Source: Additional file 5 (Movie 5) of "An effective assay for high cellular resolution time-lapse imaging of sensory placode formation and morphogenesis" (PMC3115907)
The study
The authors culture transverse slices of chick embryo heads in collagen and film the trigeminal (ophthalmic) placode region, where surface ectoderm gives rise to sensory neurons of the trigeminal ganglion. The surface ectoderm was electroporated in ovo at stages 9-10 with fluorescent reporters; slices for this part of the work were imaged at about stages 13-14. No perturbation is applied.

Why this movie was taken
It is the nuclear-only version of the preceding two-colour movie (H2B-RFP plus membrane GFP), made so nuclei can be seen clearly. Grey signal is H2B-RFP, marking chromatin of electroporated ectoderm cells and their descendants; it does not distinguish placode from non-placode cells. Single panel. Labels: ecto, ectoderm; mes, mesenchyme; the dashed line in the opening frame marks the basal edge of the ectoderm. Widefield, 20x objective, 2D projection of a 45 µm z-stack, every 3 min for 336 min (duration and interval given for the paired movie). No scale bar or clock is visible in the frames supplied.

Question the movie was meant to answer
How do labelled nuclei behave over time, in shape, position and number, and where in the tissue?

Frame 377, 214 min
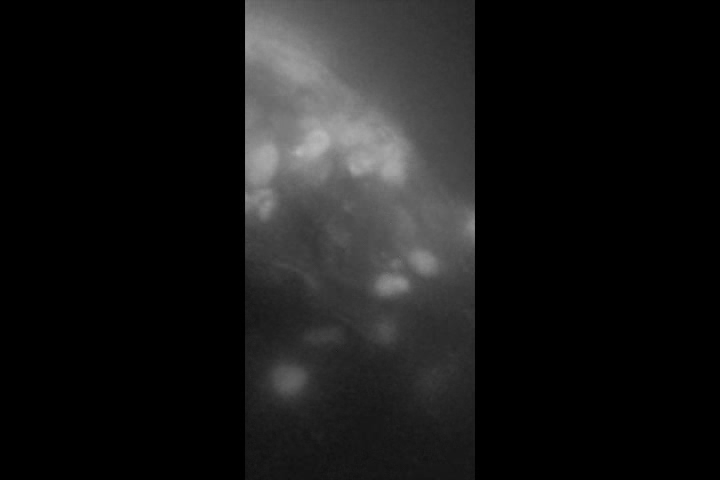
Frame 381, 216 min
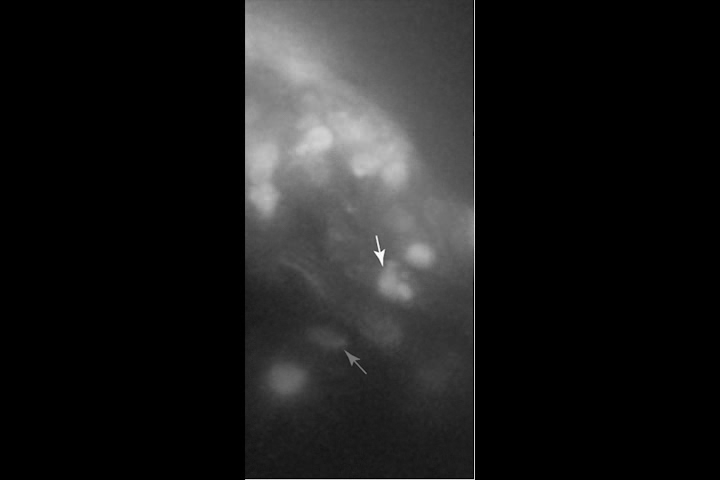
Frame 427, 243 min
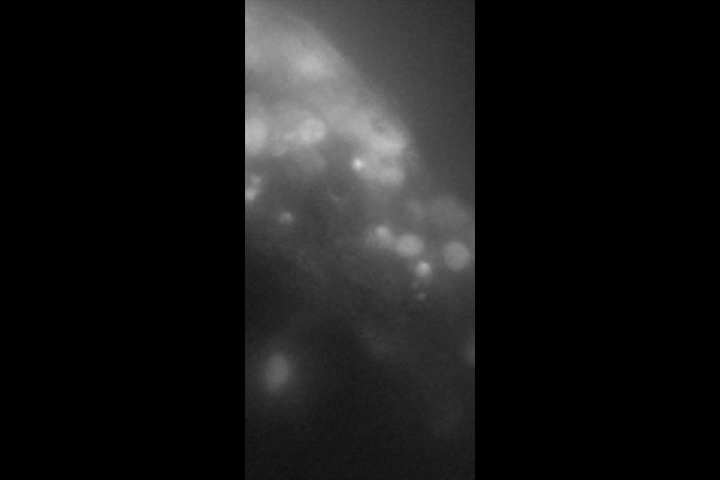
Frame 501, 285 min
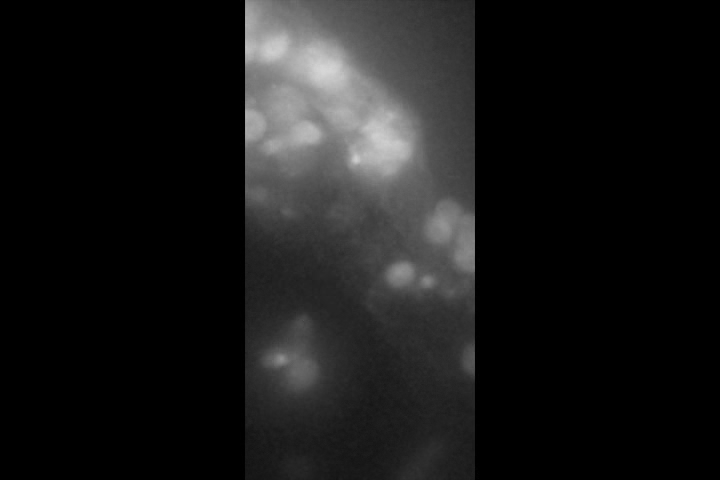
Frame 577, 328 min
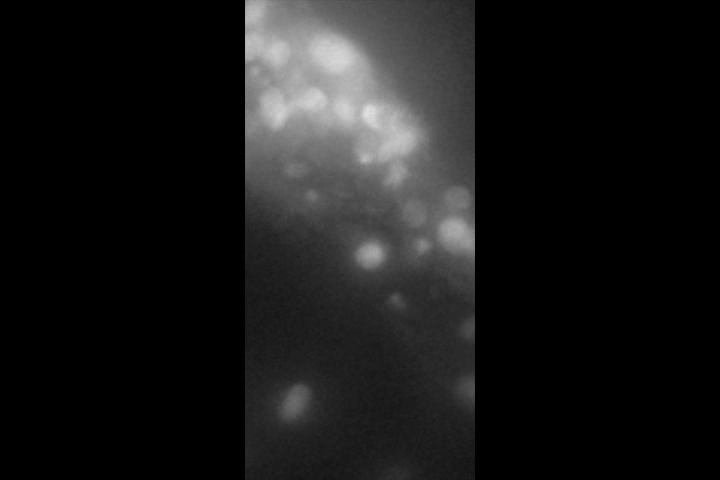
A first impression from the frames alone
The more basal product travels back apically and laterally past a stationary nucleus, then parks for about an hour. Seen: between about 230 and 249 min the compact basal body moves more than a nuclear length apically and laterally while the intact oval neighbour barely moves. It then lies close to smooth nuclei as a small bright body until about 328 min, and is no longer distinct at 336. Its sibling goes the opposite way, out of the base, so the more basal product stays and the more apical one leaves. Inference: this reversal is odd for two living daughters. A small compact body moved quickly and then held fits epithelial neighbours pushing or engulfing apoptotic fragments, followed by digestion. Epithelial clearance and redistribution of dead-cell fragments is known from other embryos.

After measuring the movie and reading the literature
Probable dead-cell fragment moves inside the chick placode
In one cell of one chick head slice, a piece of chromatin that the authors treat as the product of a cell division never becomes a nucleus: it moves about two nuclear widths within the tissue layer, stays near one place for about an hour and fades, as a fragment of a dying cell would.

A cell near the basal side of the chick trigeminal placode is presented in the source paper as dividing just before one daughter leaves the epithelium. The first reader noticed that the other, more basal product reverses, moves apically and sideways, then parks. That track is real, in one cell of one slice. It moves 54 px in 18 min, about two neighbouring nuclear widths, while the nearest intact nucleus moves 13 px. For the next hour it stays within 29 x 10 px, then fades as it drifts apically. The neighbour is still only during the jump; later it moves to the body and away again.

No death marker, z-stack or inhibitor is available, so what follows is inference from shape and from the paired membrane movie. A bright GFP sphere appears beside the parent nucleus within one or two intervals. The chromatin separates, lies together and separates again, with small specks. The sphere then lies up to 44 px from the basal chromatin with no RFP above background. The basal body has no cell-sized outline and sheds a fainter speck. It widens from 8 to 15 px and back to about 12 px, but stays far below nuclear size. This looks more like a dying cell, perhaps during a failed mitosis, than two healthy daughters. The apparent brightening of the nucleus at collapse does not count, because annotated frames were rendered with different contrast.

What moves the fragment is untested. Sphere and body go basally and then apically at about the same time while parting sideways, which suggests pushing or flow acting on debris. Support is thin: one event, 10 to 12 time points, same-frame steps correlated only 0.36, and 0.69 only with a lag chosen afterwards. Engulfment is not shown: weak central GFP, no ring, no cup. Fading could be digestion, focus loss or bleaching.

Neither of the two independent movies opened shows the behaviour. Movie 3 has a persistent compact body whose motion I could not measure. Movies 4 and 6 are the same specimen.

Figure 2C shows the fragment without comment and follows only its sibling; a text search found nothing on cell death. Pushing and dispersal of apoptotic targets is described in zebrafish blastulae (PMC13522565), so this is at most a new setting for a known kind of behaviour. Its practical value is a caution: the one example that Figure 2C shows of division just before ingression, out of 'a few instances', may be a dying cell. I did not examine the other instances.

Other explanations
Living daughter of a real division (authors' account, about 12%): for, dashed cleavage plane, two bodies, some later widening; against, split-together-split sequence, specks, chromatin-poor GFP sphere, no nuclear size after more than 100 min. 
Failed mitosis followed by death (about 25%, within the dying estimate): metaphase at f353-383 cannot be excluded in a widefield projection. 
Two objects joined or sibling swap (about 10%): weak link at f413-418; against, size and brightness continuity. Movies 4 and 6 are the same specimen and cannot settle it. 
Tissue drift as sole cause (about 15%): sphere and body part sideways and the oval moves 13 px during the jump; drift contributes to the parked phase. 
Self-driven blebbing (about 20%): the sphere changes shape at f413. 
Unlabelled phagocyte carrying the piece (about 20%): invisible in this movie. The movement rivals overlap.

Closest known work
Nearest paper opened: PMC13522565 (relevant passages): in zebrafish blastulae, surface epithelium engulfs apoptotic cells with phagocytic cups and pushes them with epithelial arms, dispersing targets that need no motility of their own; it credits the arms to earlier work (its ref 8, not opened). Same: dead material displaced beside an epithelium. Differs: protrusions imaged directly and many targets there; here one fragment, no protrusion seen. What is left as new: one descriptive track of a probable dead-cell fragment in chick trigeminal placode. 
PMC3115907, source paper, opened. 
Abstracts in search only: PMC8085119, mouse blastocyst cells remove apoptotic neighbours; PMC7612538, corpse tracking with macrophages in Drosophila; PMC5712531, review of non-professional phagocytes. 
Searches on placode or chick death and clearance found no such track, which is weak evidence of absence.

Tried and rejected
Splice or repeat artefact: freeze frames exist for drawn marks, but time points match Movie 4 (r > 0.99). First red-green overlay was two time points out of register and discarded. Bleed-through at the body: rejected using the oval nucleus. Engulfment ring: radial GFP profile shows only a weak central peak. Nuclear peak and area at f348-353 as a measure of condensation: rejected, contrast differs in annotated frames and area rises again to 805 at f358 and 781 at f383 when pieces lie together. Integrated body intensity as a digestion clock: rejected, it varies from about 7,400 to 15,800 without steady decline until the end. Movie 3 track: hopped between objects. Spot count over time did not follow visible fragments and was dropped.

